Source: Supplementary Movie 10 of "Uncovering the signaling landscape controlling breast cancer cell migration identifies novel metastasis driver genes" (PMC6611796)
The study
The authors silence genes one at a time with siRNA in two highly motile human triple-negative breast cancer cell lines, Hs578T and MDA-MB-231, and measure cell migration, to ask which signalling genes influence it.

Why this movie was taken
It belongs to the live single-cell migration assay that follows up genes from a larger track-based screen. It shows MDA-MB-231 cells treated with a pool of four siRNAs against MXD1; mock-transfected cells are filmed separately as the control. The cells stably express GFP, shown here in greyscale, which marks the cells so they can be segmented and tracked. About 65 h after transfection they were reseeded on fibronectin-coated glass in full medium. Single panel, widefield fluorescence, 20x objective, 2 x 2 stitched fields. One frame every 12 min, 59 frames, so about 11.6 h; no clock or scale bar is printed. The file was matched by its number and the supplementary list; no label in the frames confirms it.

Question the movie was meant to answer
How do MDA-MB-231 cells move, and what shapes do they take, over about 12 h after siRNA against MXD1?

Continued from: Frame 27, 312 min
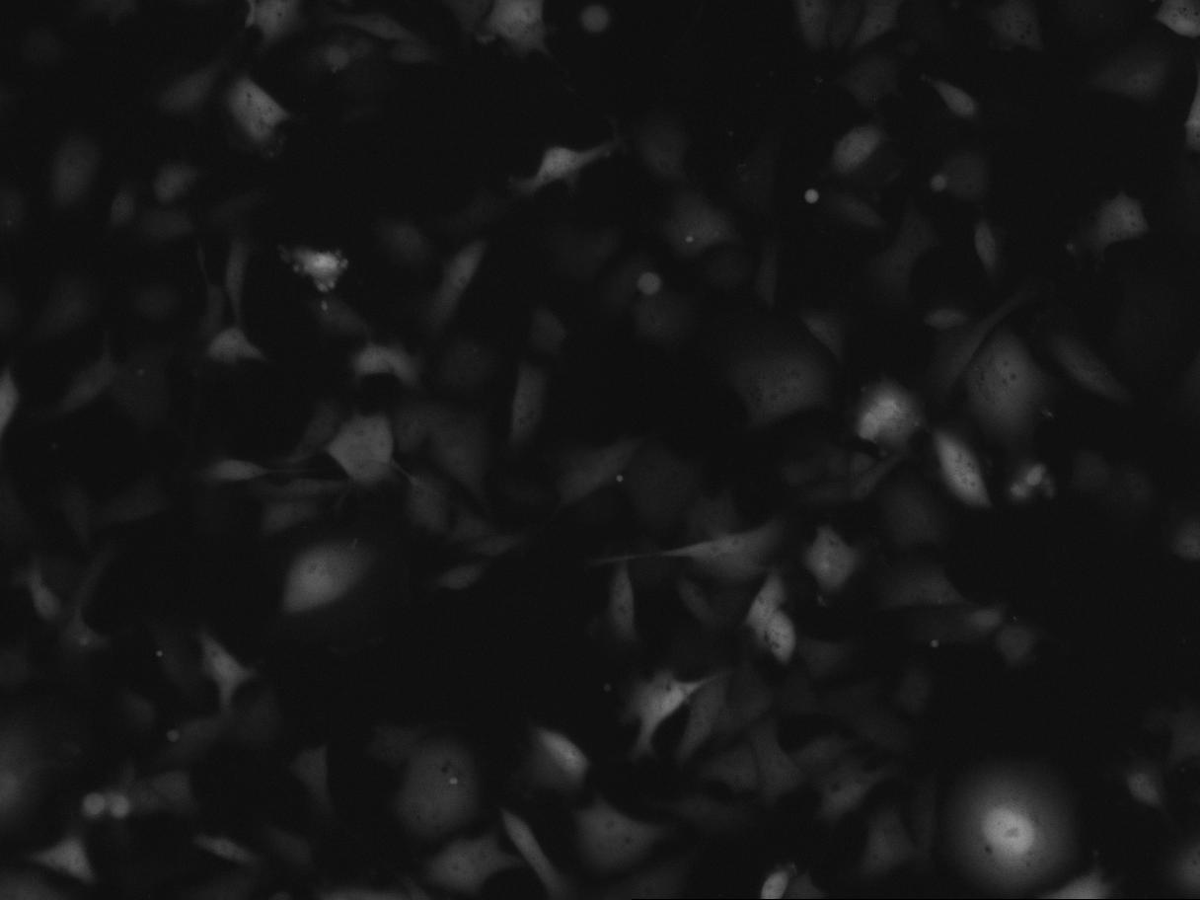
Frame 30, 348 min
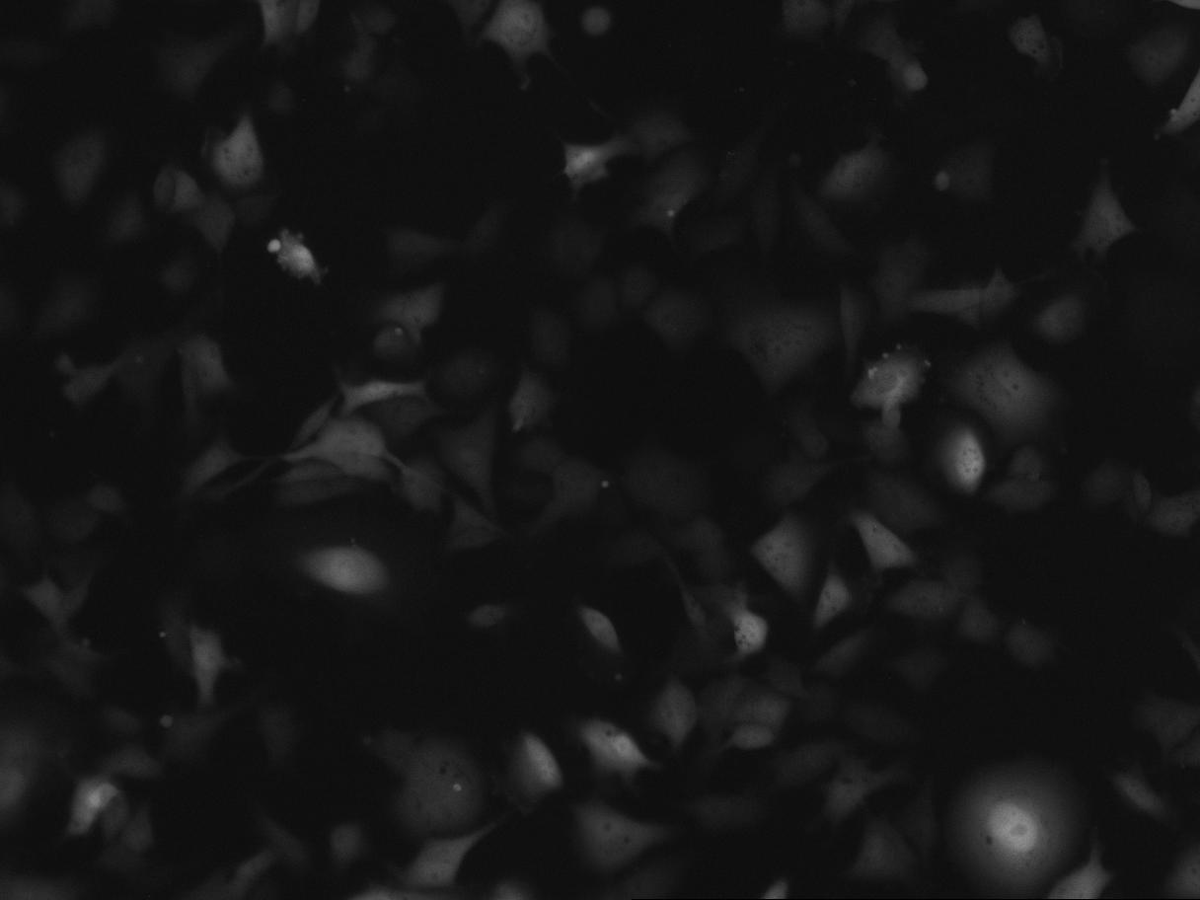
Here a cell resolves front and rear into movement by rapid adhesion release, and contacts between cells prove short-lived. The polarised central cell loses its long tail by 324 min and becomes a broad polygon, then a kite, consistent with abrupt rear detachment and contraction. The lens-shaped and vacuolated cells separate by 324 min and keep parting. MDA-MB-231 cells have a silenced E-cadherin promoter (PMC6875428), so weak cell-cell adhesion probably helps, perhaps with contact inhibition. Below them, a bright branched cell retracts its side process and travels downward, its broad edge leading and a tapered rear trailing.

The cluster of bodies toward the right edge is one blebbing mass at 324 min that smooths and dims, leaving what look like two flattened cells by 348 min. That fits violent blebbing during a late mitotic exit, about three hours after rounding, rather than death. In the upper centre, the daughter that had stayed a small sphere since the division at 228 min finally flattens beside its sister by 324 min, so re-adhesion can lag by more than an hour and a half. The spiky cell flattens and dims but sprouts small peripheral knobs; the upper-left blebber also persists, its fate unresolved.

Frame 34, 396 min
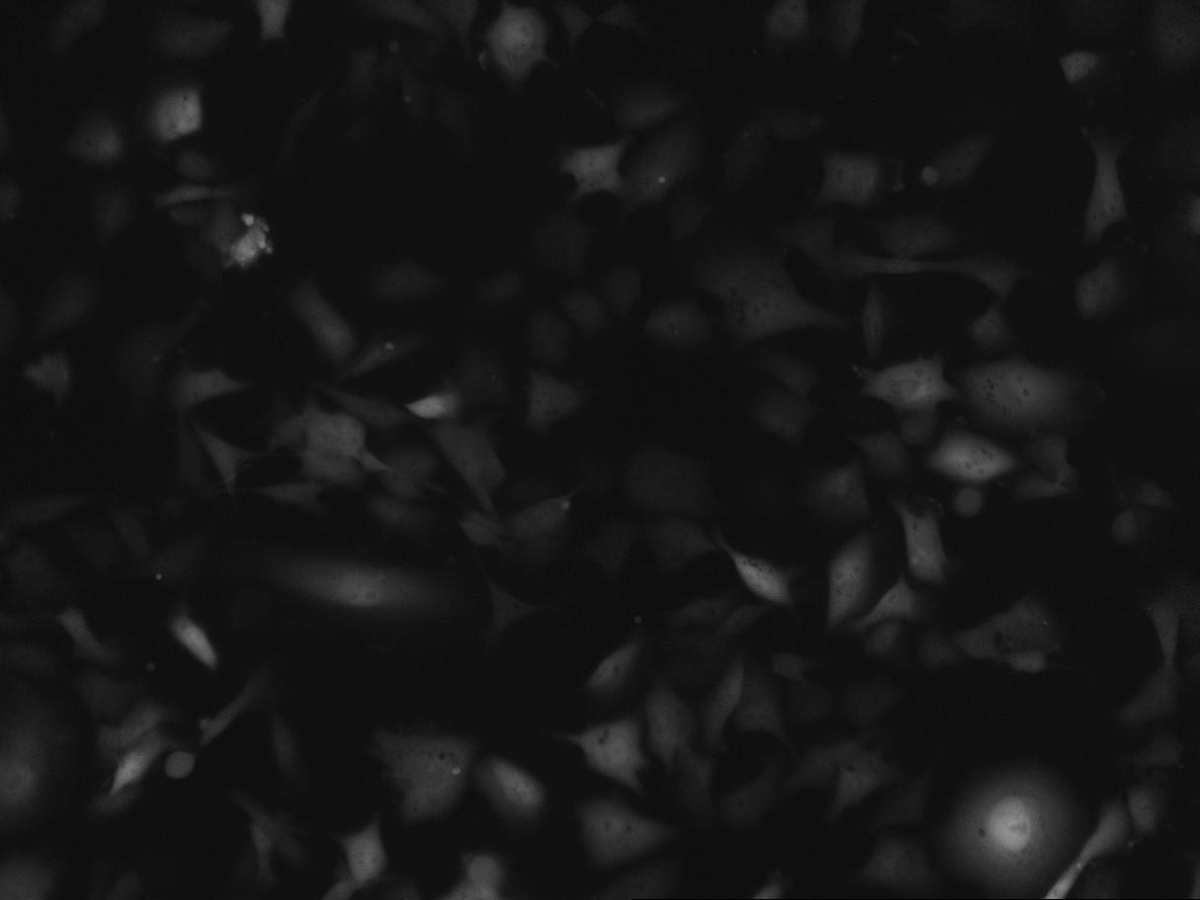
Several cells here repolarise rather than persist in one direction, retracting and then protruding along a new axis. The vacuolated cell that met the lens contracts into a compact star by 372 min, then stretches into a spindle with a thin process trailing up behind it by 396 min. The bright branched cell stops its downward travel and stays almost in place, widening into a polygon drawn to a point on one side. The nearby lens-shaped cell shortens to an oval at 372 min and re-extends nearly at right angles to its old axis. Local loss of adhesion, with Rac-driven protrusion restarting elsewhere, would probably explain these turns. A triangular neighbour narrows to a lens at 360–372 min and spreads again by 384 min, so contraction does not always lead to mitosis.

Mitosis does finish at the top margin, where the sphere that rounded at 240 min becomes two small daughters at 372 min, a delay of about 132 min; they begin to flatten by 384 min.

The spiky cell resorbs its knobs by 372 min and spreads into a pointed polygon, strengthening the case for reversible blebbing. The upper-left blebber instead shifts sideways and breaks into a tighter cluster of bodies without re-spreading, which favours death. The large oblong cell flattens into its longest form yet. Cells beside the lower-left cluster and right of centre are round at 396 min, perhaps entering mitosis.

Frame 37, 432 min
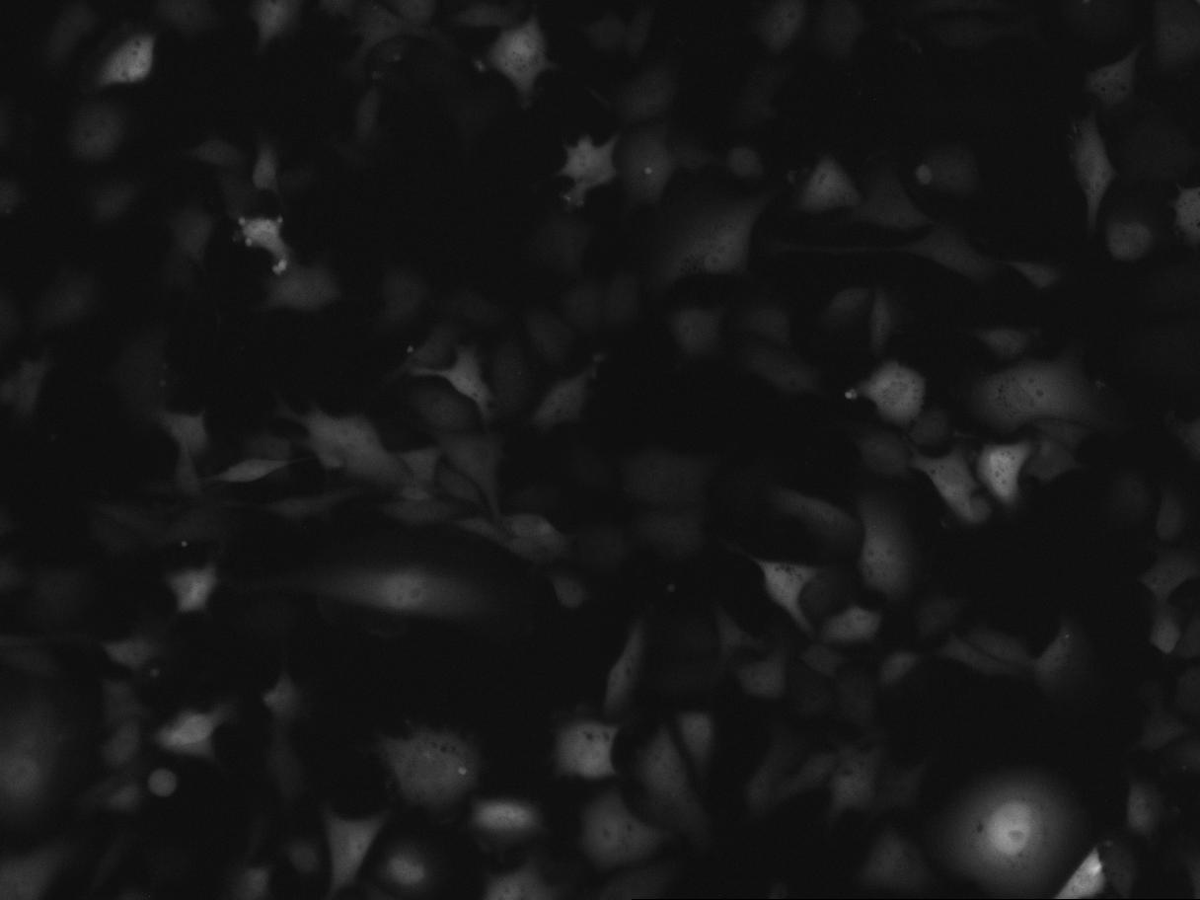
The migrating cells are turning contraction into short steps, then spreading again. Left of the large oblong cell, a bright lens-shaped cell keeps a tapered rear at 408 min, draws it in by 420 min and spreads into a polygon about a cell length further up, consistent with rear release followed by new protrusion. A bright central lens contracts into a knobbly body at 408 min and re-extends as a branched cell by 432 min. The vacuolated spindle broadens its front but keeps its thin process, so its rear is probably still anchored.

The upper-left blebber smooths into a body with short arms by 432 min, weakening my death reading, though its small knobs persist. The spiky cell contracts into a rounded polygon with one knobbed process, perhaps premitotic. The sphere beside the lower-left cluster stays undivided for at least 36 min, so mitosis is still unproven there. The large oblong cell shortens and lengthens while its centre creeps only about a quarter of its own length, showing again that shape change can far exceed travel.

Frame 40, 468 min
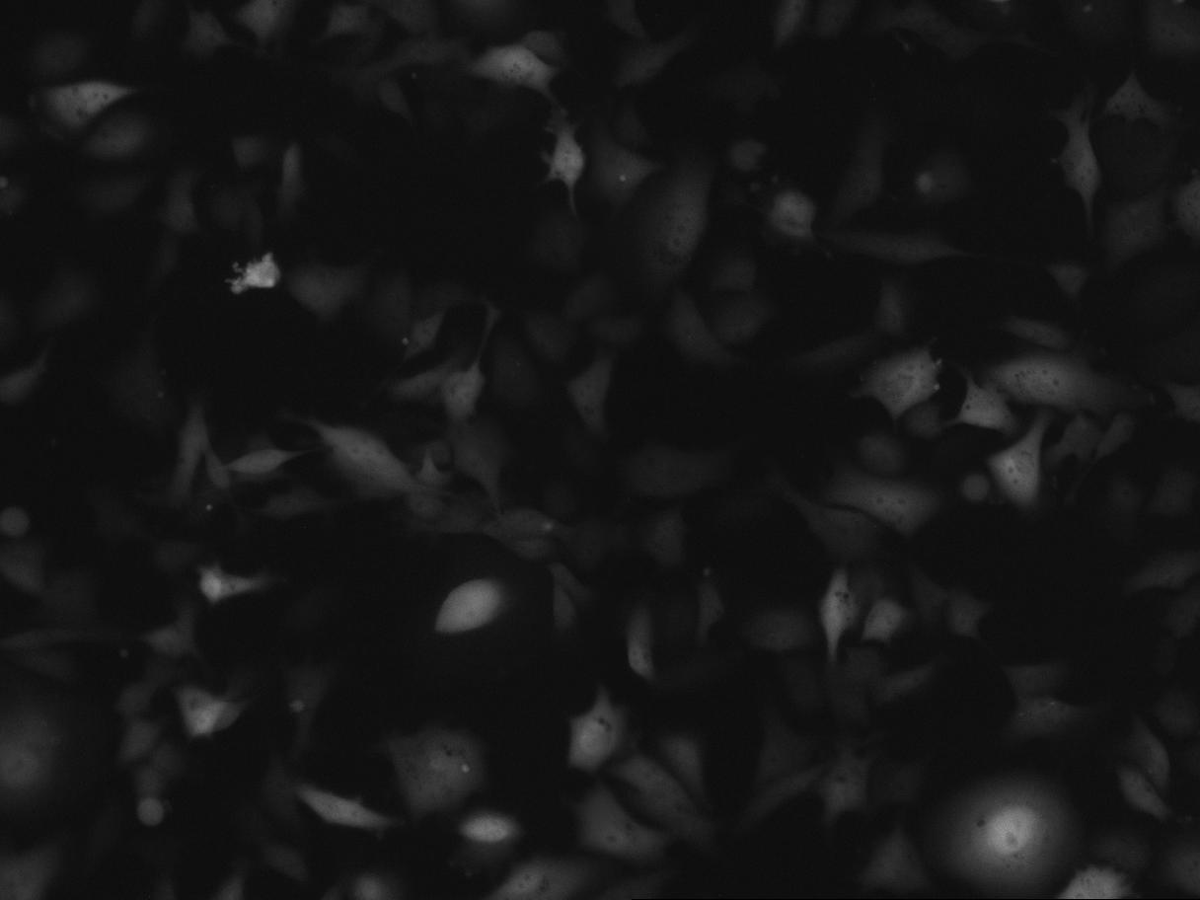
Contraction is winning over spreading in the large oblong cell, while its neighbours contract and recover. It shortens abruptly between 444 and 456 min and is a sharp-edged lens by 468 min, brighter probably because its GFP now fills a thicker, smaller body. Mitotic entry is possible, but its earlier compaction reversed, so only rounding and division would settle this.

The vacuolated cell below the right-hand group withdraws its thin process by 456 min and becomes a spindle slightly further right, supporting release of a rear that had been anchored. Just above, an upright elongated cell balls up briefly at 456 min and re-spreads nearly crosswise by 468 min, a quick repolarisation. The spiky cell also re-spreads, so my premitotic suggestion for it was wrong.

The upper-left blebber breaks up again into a bright, ragged clump, favouring death. A triangular cell in the upper right rounds up with small bodies beside it, perhaps blebbing or entering mitosis. The lower-left sphere drifts but stays undivided after about 72 min, suggesting delay or weak attachment.

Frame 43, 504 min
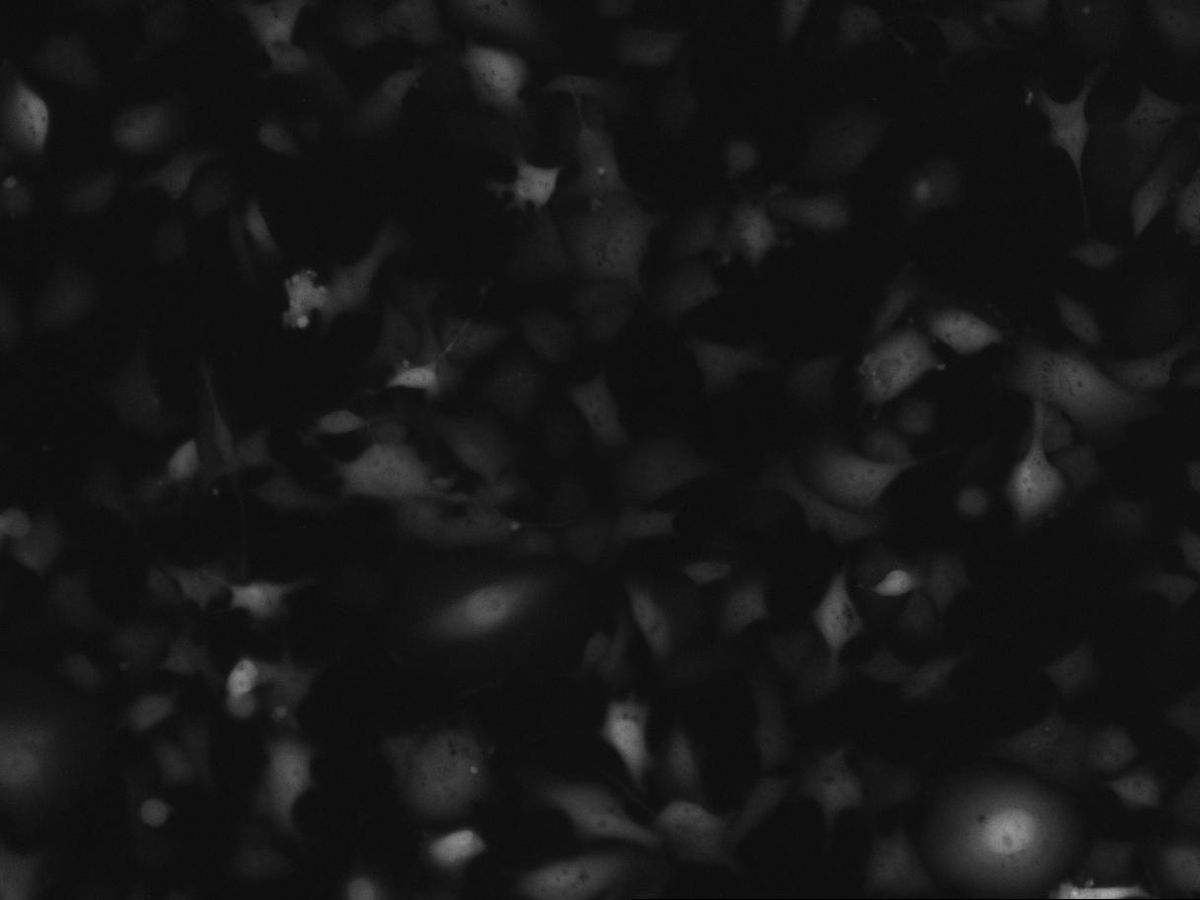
The large oblong cell spreads again: over 36 min it changes from a sharp lens to a longer, dimmer body with tapered ends and never divides. Mitotic entry is therefore unlikely, and this looks like another contraction cycle in which adhesions and protrusions are rebuilt.

A small cell beside the large left-hand spindle also rounds up, is a sphere by 492 min and a single lens by 504 min. That is too brief for mitosis here, and temporary loss of adhesion is more likely. A lower-left spindle pulls into a compact triangle by 492 min, then spreads along a new axis.

On the right, a bright cell's body moves downward while its rear stretches into a thin neck, so the rear is probably still anchored; its triangular neighbour steps upward about a cell length. The upper-left blebber keeps extending arms and shifting toward a neighbour, which weakens death. The blebbing upper-right cell becomes star-shaped, arguing against mitosis. The lower-left sphere stays undivided after 108 min.

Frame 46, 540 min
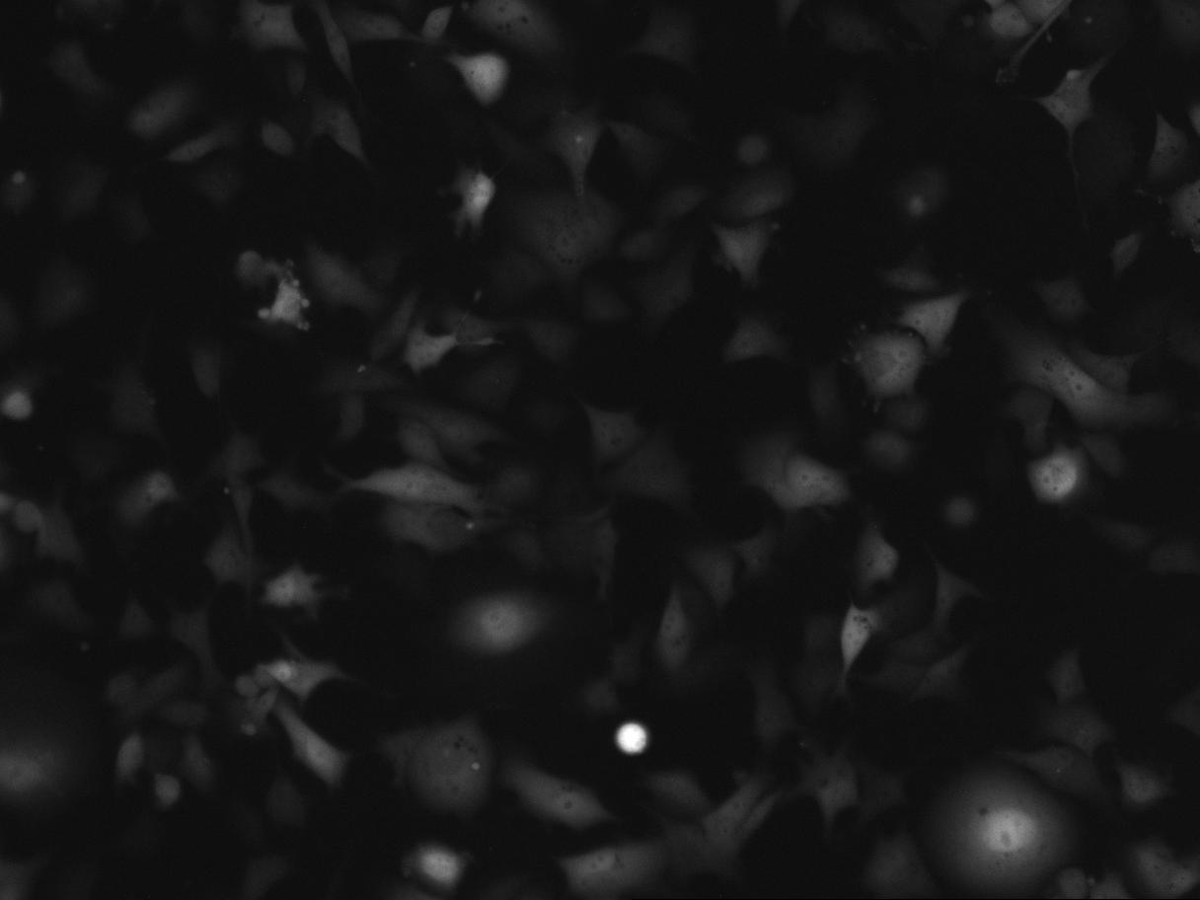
A bright tapered cell low in the centre gives up its attachments within 12 min: it is a polygon at 504 min and a smooth, much brighter sphere from 516 min on, because its GFP is packed into a thicker body. This fits mitotic rounding, but with no division by 540 min, detachment remains possible.

The right-hand cell loses its thin neck by 516 min while its body barely moves, supporting an anchored rear; it then rounds up, so release became contraction, not a forward step. The large oblong cell shortens into a hazy oval over the whole interval, another contraction cycle rather than clear mitotic entry.

Near the upper centre, a ragged bright cell travels steadily leftward about a cell length, its small protrusions changing throughout. The spiky cell rounds with short spikes, probably retraction fibres or blebs. The lower-left sphere, round since 396 min, becomes lobed at 540 min, so it is either starting to divide or re-spreading. The upper-left blebber compacts and re-extends, its fate still unresolved.

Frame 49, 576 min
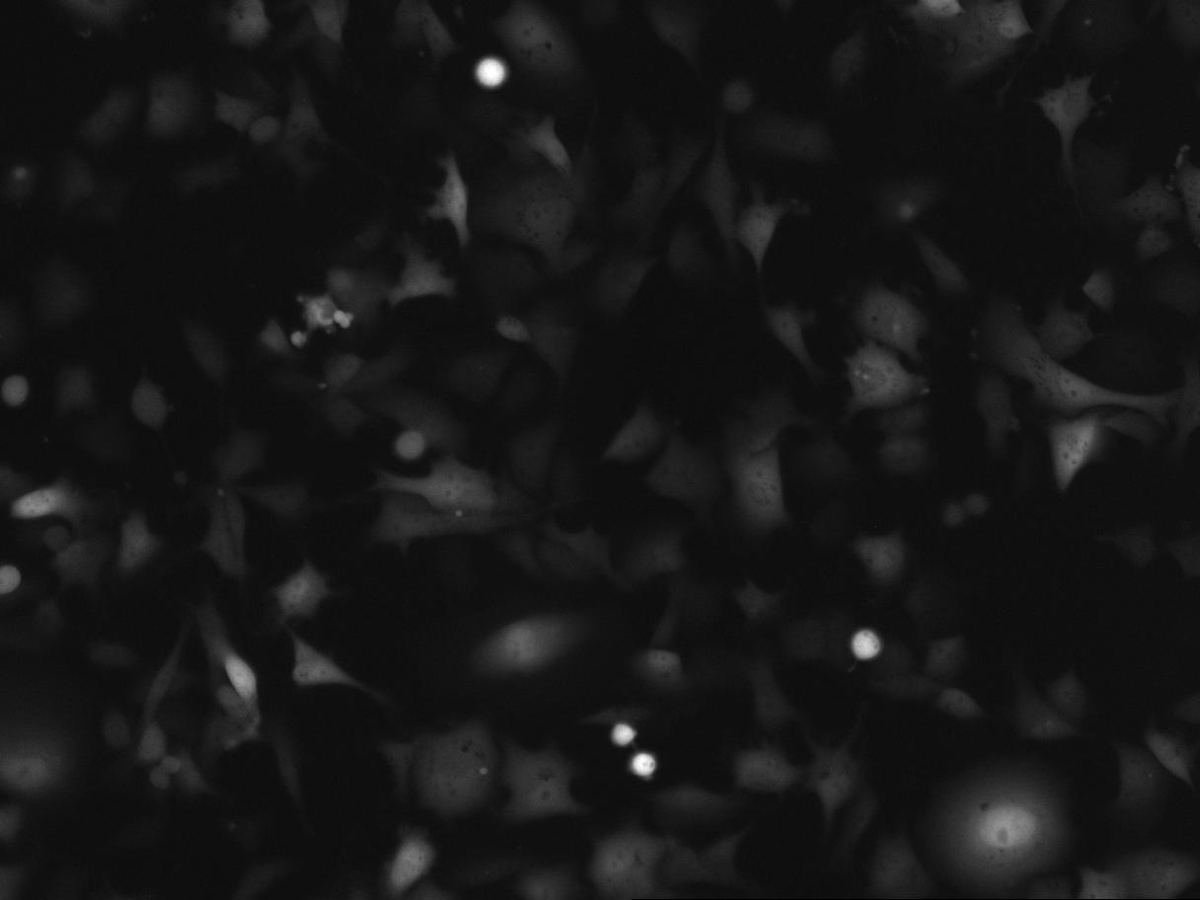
Mitosis is confirmed in the bright sphere low in the centre, so detachment can be dropped. It stays round until 552 min, is a knobbly, lengthened body at 564 min and is two separate small daughters by 576 min. Anaphase elongation, polar cortical blebbing and an actomyosin ring pinching the middle probably explain this, within about an hour of rounding. Two dim spheres, the lower-left one and one on the right, also divide by 552 min, but each had been round since about 396 min, so mitosis took more than two and a half hours; the daughters on the right stay round.

Other cells round in turn: a tapered cell near the top is a smooth sphere from 552 min, one beside the broad central cell from 564 min, and one right of centre draws in its tail and is spherical by 576 min. All may be entering mitosis.

The bright right-hand cell, rounded at 540 min, instead re-spreads into a triangle, and the spiky vacuolated cell becomes a polygon, so those contractions were not mitotic. The large oblong cell lengthens again without dividing. The upper-left blebber sheds or extrudes compact bright bodies, again favouring death.

